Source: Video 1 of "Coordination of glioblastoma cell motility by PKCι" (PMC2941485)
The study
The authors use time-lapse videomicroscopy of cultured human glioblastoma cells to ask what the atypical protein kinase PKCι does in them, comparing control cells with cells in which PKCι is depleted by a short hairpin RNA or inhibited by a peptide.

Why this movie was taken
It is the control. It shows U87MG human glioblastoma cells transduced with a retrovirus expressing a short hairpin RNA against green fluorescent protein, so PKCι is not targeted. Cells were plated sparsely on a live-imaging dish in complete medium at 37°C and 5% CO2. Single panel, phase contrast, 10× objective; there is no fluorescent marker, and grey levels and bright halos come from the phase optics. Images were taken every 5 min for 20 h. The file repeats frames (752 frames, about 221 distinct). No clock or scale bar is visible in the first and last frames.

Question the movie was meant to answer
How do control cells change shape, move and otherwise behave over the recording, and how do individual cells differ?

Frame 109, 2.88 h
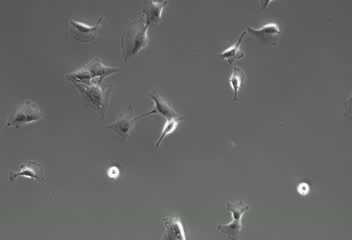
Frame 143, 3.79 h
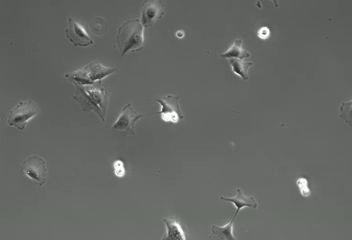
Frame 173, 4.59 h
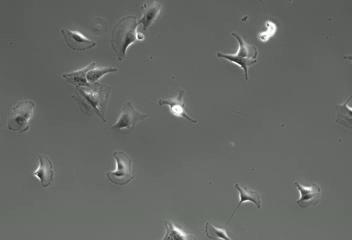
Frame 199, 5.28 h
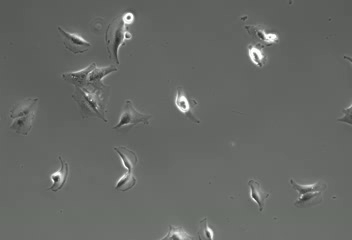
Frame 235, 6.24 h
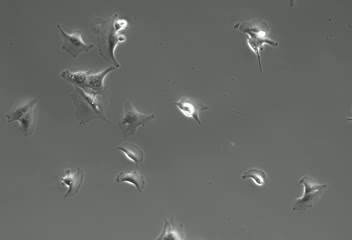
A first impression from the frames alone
Daughters born touching other cells seem to re-spread much later than daughters born on open dish. Seen: the isolated pairs flatten within about 50 min of appearing as two bodies (1.5 to 2.35 h, 3.4 to 4.2-4.3 h for two pairs, 10.4 to 11.2 h). Pairs dividing against or on a neighbour are slower: right-hand chain 3.57 to about 6.7-7.8 h, top crescent neighbour 5.7 to about 7.2 h, top-left 8.9 h with only partial flattening at 9.97 h, top-left 13.2 h with flattening at about 17.3-18.9 h. The upper-right pair splits: one daughter flattens from 4.8 h, while the compact one lies beside a neighbour and opens only from 7.9 h. The notes record the variation but do not link it to contact. Inference: a neighbour may occupy the adhesive surface, hold the daughter on top of its lamella, or suppress Rac-driven spreading at contacts. The sample is small and overlap makes the timing of contact daughters uncertain.

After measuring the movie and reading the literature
Newborn cancer cells touching neighbours often flatten late
In one control movie, 4 of 5 glioblastoma cell pairs born against or on another cell stayed round for more than two hours, while 0 of 4 pairs born on open dish did; the cause was not tested.

What could not be tested comes first. No available file contains another untreated control field, z-stacks or an adhesion marker, and the two treated movies showed no division on a neighbour. The cause of the delay and its repeat in other fields are therefore untested.

When an adherent cell divides it rounds up, splits, and the daughters flatten again. In this control movie 4 of 5 pairs born against or on another cell kept their bright round look for more than two hours, against 0 of 4 pairs born on open dish (1.44, 2.08, 3.25, 3.55 and 5.49 h against 0.75-1.44 h; a check, pictures). The order is kept over twelve threshold settings (exact p 0.016-0.032), but the grouping was by eye and suggested by this movie. One contact pair falls below two hours in 3 of 12 settings, and one open pair is cut by the image edge. Rounding before the furrow was similar, so the delay lies after division.

Contact is not a strict rule. The crescent pair was no slower than the slowest open pair, and one daughter darkened within half an hour while touching a neighbour. Conversely, an upper-right mother divided free of neighbours, yet one daughter stayed compact against its sister and arriving cells for almost four hours. A further slow pair, missed by the first reader, divided at frames 309-311 and opened at 413-427.

In 3 of 5 contact pairs the host's edges or arms emerge around the bright bodies, as if these sit on top. I infer that such daughters lack free dish to grip. Contact signalling, and adhesion to neighbours that persists from mitosis, remain possible; the latter is suggested by the nearest paper opened, PMC10104879.

In the treated movies, three isolated pairs flattened within about an hour, one pair had a daughter that took about 2.2 h with no neighbour near, and one pair had only begun when recording ended. Two isolated PKCι-depleted cells stayed round without completing division, the paper's own phenotype, so contact does not explain that phenotype.

The source paper gives 150-300 min for all 35 control mitoses and, in the passages and figures 1, 2, 6 and 7 that I opened, does not mention neighbours. One contact pair here took roughly 320-400 min. What remains is a timing association in nine pairs of one field, with an ordinary likely cause.

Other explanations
Contact signalling that holds back spreading beside the neighbour, about 15%: not excluded; against it, a crescent daughter spread while touching.
Mitotic cell-cell adhesion that persists and keeps daughters attached to host or sister, about 15%: PMC10104879 makes it plausible; untested here.
Chance or by-eye grouping in nine pairs, about 10%: the association was found and tested in one field.
Halo artefact with daughters already spread beneath, about 3%: compact bodies with two dark centres later put out new edges, but there is no z information.
Unhealthy division or recording time, about 2%: delayed pairs spread in the end; an open pair at 10.3 h is among the fast ones.

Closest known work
Nearest opened: PMC10104879 (passages). Same: rounding cells weaken adhesion to matrix and strengthen it to neighbours, and between daughters before spreading. Differs: force spectroscopy in other cells; the passages read give no flattening times by contact. Left as new: only the timing association in one field of U87MG cells (4 of 5 contact against 0 of 4 open over 2 h).
PMC2941485 (source, passages and figures): same assay and times from rounding to flattening, no contact analysis.
PMC10165398 (search opening only): partial adhesion loss causes rounding, interphase cells.
PMC4949487 (search opening only): substrate adhesion shapes the furrow.
Poor spreading on top of other cells is background from memory, not opened. Five short searches found no direct comparison, which is weak evidence of absence.

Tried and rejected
Longer mitosis as the cause: rounding times overlap. Late recording time: an open pair at 10.3 h took 1.44 h. Threshold choice: order kept over 12 settings, with the top-left and second bottom pairs shifting. Automated trace for the whole upper-right group: rejected, as a second cell rounds and divides in the box. A long-lived bright body on a cell in the inhibitor movie was not counted, as no division was seen. Contact as an all-or-none rule: rejected by the fast crescent daughter and the slow daughter born in the open.

